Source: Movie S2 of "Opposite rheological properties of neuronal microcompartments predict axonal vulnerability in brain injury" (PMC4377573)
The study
The authors grow single primary rat cortical neurons (from day-18 embryos, 4 or 5 days in culture) on 10 µm wide printed laminin lines, which give them a bipolar shape. They use magnetic tweezers to pull on beads attached to the cell body or to a neurite, and derive the mechanical properties of each compartment from the bead's motion.

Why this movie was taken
It is a representative pulling test on the neurite; a companion movie shows the cell body. A 4.5 µm superparamagnetic bead coated with fibronectin, meant to couple to the cytoskeleton through integrins, sits on the neurite. The tweezers apply a constant force pulse, directed in the image plane. Single panel, greyscale transmitted light, no fluorescent marker: the dark round object with a bright centre is the bead, and the thin horizontal line is the neurite. No drug treatment is mentioned. Frame interval, force, pulse length, pulse timing and pulling direction are not given for this movie. The legend mentions a 10 µm scale bar, but none is visible in the frames supplied; the bead diameter can serve as a scale.

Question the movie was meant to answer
How, if at all, do the position of the bead and the neurite beneath it change over time when a constant magnetic force is applied?

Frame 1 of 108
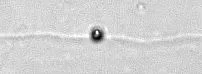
A single cortical neurite runs across the field as a process much thinner than the 4.5 µm bead sitting on it; the cell body and growth cone lie outside the view. In neurites generally, bundled microtubules cross-linked by MAPs and accompanied by neurofilaments form the core. A spectrin-actin cortex under the membrane surrounds it, with actomyosin helping to set tension, and integrins and other receptors hold the process to laminin. None of these parts is resolved here. The bead's fibronectin should engage integrins on the upper surface, so a magnetic pull would pass through that contact into the cortex and perhaps the core. The test asks how much the neurite yields at once, how much it creeps under steady load, and whether it recovers. Elastic elements would store the load, while sliding cross-links or detaching adhesions would dissipate it.

For now the neurite looks undeflected. It meets the bead from both sides without a kink, and its gentle waves over tens of micrometres suggest that it is not pulled taut, probably following scattered adhesions within the wider laminin line. The bead's centre lies slightly to one side of the neurite axis, so it may be attached off-centre. One frame cannot show whether force is already on or how firmly the bead is bound.

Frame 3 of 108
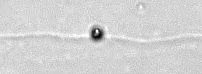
The neurite's attachment to the bead has begun to yield, most likely because the magnetic force has just come on. The bead holds still at first, then shifts by about a tenth of its diameter, roughly 0.4–0.5 µm, in a single frame step. It moves across the neurite, further toward the side where it was already offset. A nearby particle on the substrate stays put, so this is not stage drift.

The neurite on either side of the bead hardly moves and forms no clear kink. This first give therefore seems to be local: probably the bead tilts or rolls on its contact while integrin links, membrane and the actin-spectrin cortex shear, before much load reaches the microtubule core or the laminin adhesions. The stretch hidden under the bead could still be bending slightly. One step cannot separate an elastic jump from the start of creep, or exclude slipping of the bead's bonds.

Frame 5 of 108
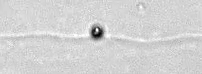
The bead's attachment keeps yielding under what is probably a steady pull, but in smaller steps. The bead moves the same way across the neurite by roughly 0.25 µm in the first frame step and about 0.2 µm in the next, while the substrate particle stays still. Added to the earlier jump of 0.4 µm, the total is about 0.85 µm. This slowing favours a loaded viscoelastic tether: integrin links, membrane and spectrin-actin cortex stretch and take up more of the force, while cross-links probably slip and rearrange, giving slower creep. A bead whose bonds were simply failing would be expected to speed up instead, though two small steps cannot exclude some bond slippage or rolling.

The neurite keeps its waves, but right beside the bead it may already lift by 0.1–0.2 µm. If so, the contact is passing some load into the shaft from the start. The bead's halo makes this uncertain, and the bead's motion clearly exceeds that of the visible neurite beside it.

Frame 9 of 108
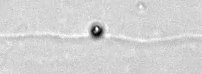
The neurite's attachment has passed from its early quick give into slower creep under what is probably still a constant force. The bead advances another 0.3 µm or so across the neurite over four frame steps, about 0.08 µm per step, bringing the total to roughly 1.2 µm. It neither rebounds nor speeds up, which supports the viscoelastic reading over bonds failing in a cascade. The early jump probably stretched the elastic links. The creep that remains probably reflects cross-links turning over and slipping in the spectrin-actin cortex, with some membrane flow, though gradual slippage or rolling of the bead would look similar.

The neurite now rises slightly toward the bead, by about 0.2 µm at 4–5 µm from its centre on both sides, so some load is reaching the shaft. The bead's halo blurs the stretch closer in. Farther out its waves persist, so the microtubule core and laminin adhesions there show no clear displacement.

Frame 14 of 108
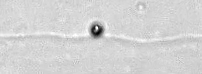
The neurite's attachment is still creeping under load, only a little more slowly. The bead advances about 0.3 µm across the neurite over five frame steps, roughly 0.06 µm per step, for a total near 1.5 µm. It does not rebound, so the force is probably still on. The gradual slowing suggests that stretched elastic elements carry more of the pull while another fraction dissipates, probably as links in the spectrin-actin cortex unbind and rebind under tension. Gradual bead rolling or a weakening pull could give a similar curve.

The neurite next to the bead has been drawn toward it as well, by about 0.3 µm at 4–5 µm from the bead's centre and 0.15 µm at 6–7 µm. The contact is therefore passing load into the shaft, and the bend is reaching farther along it. The neurite's more distant waves nearly keep their positions, so bending stays within several micrometres of the bead, probably limited by the stiff core and the laminin adhesions.

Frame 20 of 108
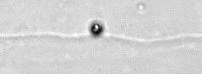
The neurite shaft is now clearly yielding along with the bead's attachment. The bead creeps another 0.3 µm across the neurite in six frame steps, for a total of roughly 1.8 µm. At about 0.055 µm per step, this is not clearly slower than before. There is no rebound, so the force is probably still on.

The neurite just beside the bead now slopes toward it, slightly more on one side, with a total rise of about 0.4–0.5 µm at 4–5 µm from the bead's centre. Perhaps 0.15 µm of that is new, so shaft bending accounts for part of the current creep, with the rest in cortex shear or bead rolling. Microtubules sliding past slipping cross-links, or nearby laminin adhesions letting go, could allow the bend, but neither is resolved. The distant waves shift by only about 0.1 µm, so the strain stays local.

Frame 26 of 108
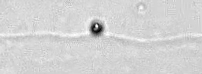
The neurite and its bead attachment continue to creep, slightly more slowly, under what is probably still a constant pull. The bead advances roughly 0.25–0.3 µm across the neurite in six frame steps, about 0.045 µm per step, for a total near 2.1 µm, with no jump or rebound. The bonds to the bead are therefore holding well enough to carry load, and the force has probably not been released.

The shaft rises further beside the bead, by 0.1–0.15 µm over this stretch, to about 0.55–0.65 µm at 4–5 µm from the bead's centre. The bend now also lifts the neurite by 0.3–0.35 µm at 6–7 µm. Shaft bending thus takes up a good part of the creep, and the rest is probably slow cross-link turnover in the spectrin-actin cortex or slippage at the bead. The distant waves persist, so the microtubule core and laminin adhesions probably still confine the strain near the bead.

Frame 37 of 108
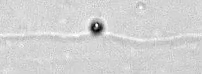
The neurite holds the shallow tent it has formed beside the bead, while its attachment creeps more slowly under what is probably still the same pull. The bead gains only about 0.25 µm across the neurite in eleven frame steps, roughly 0.02 µm per step, for a total near 2.3 µm, and it does not rebound.

The shaft beside the bead rises by no more than about 0.1 µm over this stretch. Its tent, with its peak at the contact, stands about 0.6–0.7 µm high at 4–5 µm from the bead's centre and 0.3–0.4 µm at 6–7 µm. Most of the shaft's bending had therefore already developed. The current creep is shared between a little further bending and continued shear or rolling at the contact. The neurite's nearest trough, about 15 µm away, moves by only 0.1–0.2 µm from its starting position, so adhesions and core stiffness probably still confine the strain.

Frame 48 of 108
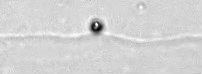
The neurite and its attachment are still creeping under what is probably the same steady pull, with no sign of a plateau. The bead gains another 0.25–0.35 µm across the neurite in eleven frame steps, for a total near 2.6 µm, while the substrate particle stays put. The creep is slowest up to about frame 46, near 0.02 µm per step, and then quickens slightly in the last few frames. A lasting tail suggests dissipation by many links slipping and rebinding at different rates, probably in the spectrin-actin cortex and between microtubules, rather than one elastic element approaching its limit.

The shaft keeps its shallow tent, sloping up to the bead over several micrometres on both sides, with no clear further rise. The bead's gain therefore probably lies mostly at the contact. The nearest trough still holds its place, so adhesions and core stiffness probably continue to confine the bending.

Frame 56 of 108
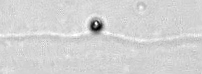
The neurite is still giving way under what is probably the same steady pull, and the creep has sped up. The bead gains roughly 0.2–0.3 µm across the neurite in eight frame steps, for a total near 2.9 µm, while the substrate particle shows no matching shift. At 0.03–0.04 µm per step, it creeps up to twice as fast as between frames 36 and 46. It also begins to slip sideways along the neurite by about 0.1 µm.

The shaft's tent shows no clear extra rise on either side of the bead, and the nearest trough holds its place. Most of this increment is therefore probably local: integrin links, membrane and spectrin-actin cortex shear, or the bead slowly rolls. Mild speeding up with a shift in direction would fit some bonds letting go and load passing to the rest, but there is no sudden jump to suggest a cascade of failure. The lack of rebound still argues against force release.

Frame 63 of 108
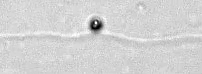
The neurite shaft gives a little more along with the bead, under what is probably still the same pull. The bead gains about 0.2–0.3 µm across the neurite in seven frame steps, keeping the recent rate of 0.03–0.04 µm per step, for a total near 3.1 µm, with no jump or rebound. It also moves another 0.1 µm or so along the neurite. The shaft beside it rises by only about 0.1 µm, so the shaft follows for part of this increment and the rest is probably further shear or rolling at the contact.

The nearest trough, about 15 µm away, lies only 0.1–0.2 µm from its starting position and has not clearly moved in this interval. The strain therefore still falls off within several micrometres of the bead. Laminin adhesions and the stiffness of the microtubule core could both set that limit, and nothing here shows slack being drawn in from farther away.

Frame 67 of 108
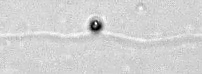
The neurite and its bead attachment have begun to spring back, most likely because the magnetic pull has just been switched off. For three frame steps the bead still crept outward, by about 0.1 µm, to a peak near 3.2 µm at frame 66. In the last step it moved roughly 0.3–0.35 µm back toward the neurite, the first clear reversal, while the substrate particle shifted less. The shaft beside the bead also seems to drop by about 0.1 µm, making the tent shallower. A slight focus change appears to start here, which makes small shifts less certain.

A recoil this quick means that some load was stored elastically, probably in stretched integrin links, spectrin-actin cortex and the bent core. It also shows that the bead is still tethered, which argues against wholesale bond failure. The step is nearly as large as the initial jump, but about 2.9 µm of displacement remains. Whether that recovers slowly, or is permanent because cross-links or adhesions rearranged, cannot be judged yet.

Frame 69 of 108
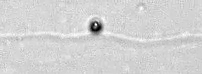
The neurite's attachment keeps recovering, now more slowly. The bead moves another 0.35–0.4 µm back toward the neurite over two frame steps, the second smaller than the first, while the substrate particle hardly moves. Recovery now totals about 0.7 µm, leaving close to 2.5 µm of displacement. Continued return in one direction strengthens the case that the pull has been switched off and makes a single-frame artefact unlikely.

A fast step followed by slower return mirrors the loading phase. Stretched integrin links, membrane and spectrin-actin cortex probably recoil first, then relax against viscous drag and cross-links that must slip or rebind. The bead rolling back on its contact would look similar.

The shaft has sunk with the bead, by about 0.1–0.2 µm close to it since the reversal began, but keeps a clear slope up to it. The bent core is thus probably relaxing too, though most of the recovery lies at the contact. The rest of the bend may relax more slowly, or sliding microtubules and released laminin adhesions may have made part of it permanent.

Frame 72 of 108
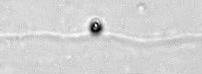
The neurite's attachment is still recovering, and the return is slowing as expected for viscoelastic relaxation after the pull is released. The bead moves another 0.25–0.3 µm back toward the neurite over three frame steps of similar size, about 0.09 µm each, while the substrate particle hardly moves. Recovery now totals roughly 1 µm, so about 2.2 µm of displacement remains.

The fast elastic recoil therefore seems to have given way to slower return. What continues is probably stretched cortex and integrin links relaxing against membrane drag and slowly rearranging cross-links, though slow rolling of the bead would look similar.

The shaft beside the bead drops by perhaps 0.1 µm, hinting that the bent core is also relaxing, but this is near the frame-to-frame flicker. A shallow slope toward the bead persists, and the distant waves hold. Slow recovery and permanent remodelling still cannot be separated.

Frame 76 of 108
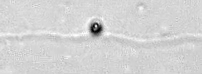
The neurite's attachment is still relaxing after the pull was probably released, and recovery is now in a slow phase. The bead drifts another 0.2–0.3 µm back toward the neurite over four frame steps, roughly 0.06–0.07 µm each, while the substrate particle shifts far less. Recovery now totals about 1.2–1.3 µm, close to 40% of the peak displacement, leaving about 2 µm.

The return has not stopped, so some of the deformation left after the fast recoil was delayed elasticity rather than permanent flow. Stretched cortex and integrin links are probably still pulling the bead back as slowly as membrane drag and cross-link turnover allow, although the bead rolling back would look similar.

The shaft beside the bead shows no drop beyond flicker and the nearest trough holds its place, so this increment lies mainly at the contact. Lasting rearrangement of microtubules or laminin adhesions remains possible but untested.

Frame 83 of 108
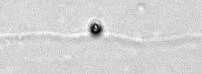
The neurite's attachment is still relaxing, more slowly again. The bead returns only about another 0.2 µm toward the neurite over seven frame steps, roughly 0.03 µm each and about half the previous rate, while the substrate particle stays put. Recovery now totals about 1.5 µm, a little under half of the peak displacement, leaving roughly 1.7–1.8 µm.

The steady decline in rate suggests that the remaining elastic stress in the cortex and integrin links is running down against cross-links that turn over slowly. Part of the residual may therefore prove permanent, through slipped cross-links or a bead that has rolled to new bonds, but the return has not clearly stopped.

The shaft beside the bead shows no drop beyond flicker, so the contact probably still accounts for most of this recovery. Near the trough, the neurite's outline becomes broken as a blurred object passes over it. The object moves steadily at about 1.1–1.2 µm per frame and crosses the neurite's line rather than following its curve, so it is probably drifting in the medium; this is not evidence that the shaft broke or shifted there.

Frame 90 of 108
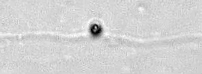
The neurite's attachment is still creeping back, and this slow phase has not clearly ended. The bead returns about 0.2 µm toward the neurite over seven frame steps, roughly 0.03 µm each. The substrate particle shifts the same way by about 0.15 µm, probably through a slow focus change, so the true gain could be smaller. Recovery is now about 1.7 µm, just over half of the peak, leaving roughly 1.5–1.6 µm.

The rate resembles the previous interval's rather than halving again. Such a tail suggests that stress in the cortex and integrin links is still being released as cross-links slip and rebind at different speeds. Some of the residual is therefore delayed, and its permanent share remains unknown.

The shaft beside the bead drops by 0.1–0.15 µm, so the bent core may be relaxing too, but this barely exceeds flicker. The neurite's outline is continuous again near the trough, where the blurred object has moved on to lie just beside the bead. This supports the view that the earlier broken look was not damage.

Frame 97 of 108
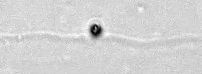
The neurite's attachment has almost stopped recovering. The bead returns only about 0.1–0.15 µm toward the neurite over seven frame steps, most of it in the first few. It then holds its place within measurement noise, while the substrate particle shows little shift. Recovery now totals roughly 1.7–1.8 µm, about 55% of the peak displacement, leaving about 1.4–1.5 µm.

Most of the quickly recoverable stress in the cortex and integrin links has therefore probably been spent. What remains looks increasingly like lasting deformation, as expected if cross-links slipped and re-formed under load, or if the bead rolled onto new bonds. A few still frames cannot exclude a recovery too slow to resolve here.

The shaft beside the bead shows little further drop and keeps about half of its peak rise, so the lasting change appears to include the neurite and not only the contact. The neurite remains continuous on both sides and the bead stays attached, so the pull caused no visible break or loss of the bead. The blurred object has passed the bead without pausing or moving it, which fits material drifting past.

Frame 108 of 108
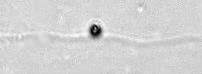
The neurite's attachment is still creeping back, very slowly. Over the last eleven frame steps the bead returns by about 0.1–0.2 µm, roughly 0.01–0.02 µm per step and in one direction, faster than the small drift of the substrate particle. Recovery therefore ends near 1.9 µm of the roughly 3.2 µm peak, leaving about 1.3 µm.

The residual is mostly lasting on this timescale: the recovered part was probably held elastically in integrin links, cortex and bent core, and the rest lost as cross-links slipped and re-formed or the bead rolled. Because the return has not fully stopped, some of it may still be delayed recovery.

The shaft beside the bead still slopes gently up to it, with about half of its peak rise left, while the distant waves show no clear lasting change. The blurred object moves away from the bead along the neurite at its earlier speed and ends as a smooth patch wider than the process, so it is probably out-of-focus material drifting past, not a swelling or transported cargo.

Overall, the response is viscoelastic: a fast jump, slowing and then steady creep, and rapid but incomplete recoil. How much arises in the contact or the shaft is only partly resolved.

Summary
The neurite couples to the bead probably through integrins and the spectrin-actin cortex, with a microtubule core and laminin adhesions resisting sideways bending. None of these parts is resolved; in chick sensory axons the actin-spectrin skeleton carries much of the load alongside microtubules (PMC7190353). Times are frame numbers because no interval is given, and sizes use the bead diameter as scale. At frame 3 the attachment yields about 0.4 µm in one step, probably as the pull begins. It creeps at a falling rate to about 2.1 µm by frame 26, slows to about 0.02 µm per frame by frames 36–46, then quickens to 0.03–0.04 and peaks near 3.2 µm at frame 66. The shaft follows partially and locally from early on, forming a shallow tent by frames 25–37. At frame 67 the bead reverses, probably because the force stops. It recoils quickly, then ever more slowly, and ends about 1.3 µm from its start. A slow focus change after frame 66 makes this uncertain by a few tenths of a micrometre, so recovery is about 50–60%. Stored elastic stress explains the recoil; cross-link slippage or bead rolling probably explains the rest.

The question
Under the probable pull, the bead moves across the neurite with a fast jump (frame 3), creep that first slows and then runs on steadily (to frame 66), then rapid but incomplete recoil (67–108). The companion cell-body movie shows the same sequence of rise, creep and abrupt recoil, which supports this force timing. The neurite beneath is drawn the same way: it rises by up to about 0.7 µm at 4–5 µm from the bead's centre and 0.3–0.5 µm at 6–7 µm, always less than the bead, and keeps about half of this rise at frame 108. Waves about 15 µm away and beyond move by no more than 0.1–0.2 µm. This fits a viscoelastic response, but force timing is inferred from the motion, and contact shear, bead rolling and shaft bending are only partly separated. Stiffness and viscosity cannot be obtained without force and frame interval.

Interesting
First, the shaft beside the bead rises and falls roughly in proportion to it, at about a third of its displacement, and both are left with a residual of 40–50% or so. The lasting offset therefore probably lies in both the contact and the shaft. Chick axons pulled sideways regain their length within 5–10 s (PMC7190353), so the residual here may reflect the contact, the adhesions or a longer load. Confidence is moderate, because focus and bead halo change. Labelled microtubules and membrane, plus a bead marked to reveal rotation, would test this.

Second, creep speeds up by up to twofold after about frame 46, and the bead slips along the neurite by about 0.25 µm between frames 52 and 66 while the substrate particle does not. The total axial shift is 0.4–0.5 µm, mostly completed before release. Partial bond loss, rolling or an oblique pull could explain both. Confidence is moderate for the motion, low for the cause. Unpulled beads, reversed pulling and blebbistatin would distinguish these.

Third, bending stays local: it spreads to 6–8 µm from the bead by about frame 30 and hardly farther. Adhesion spacing or core stiffness could set this length. Locality is fairly certain. Varying the laminin pattern, imaging adhesions, and comparing nocodazole with actin disruption would test which one limits the bend.

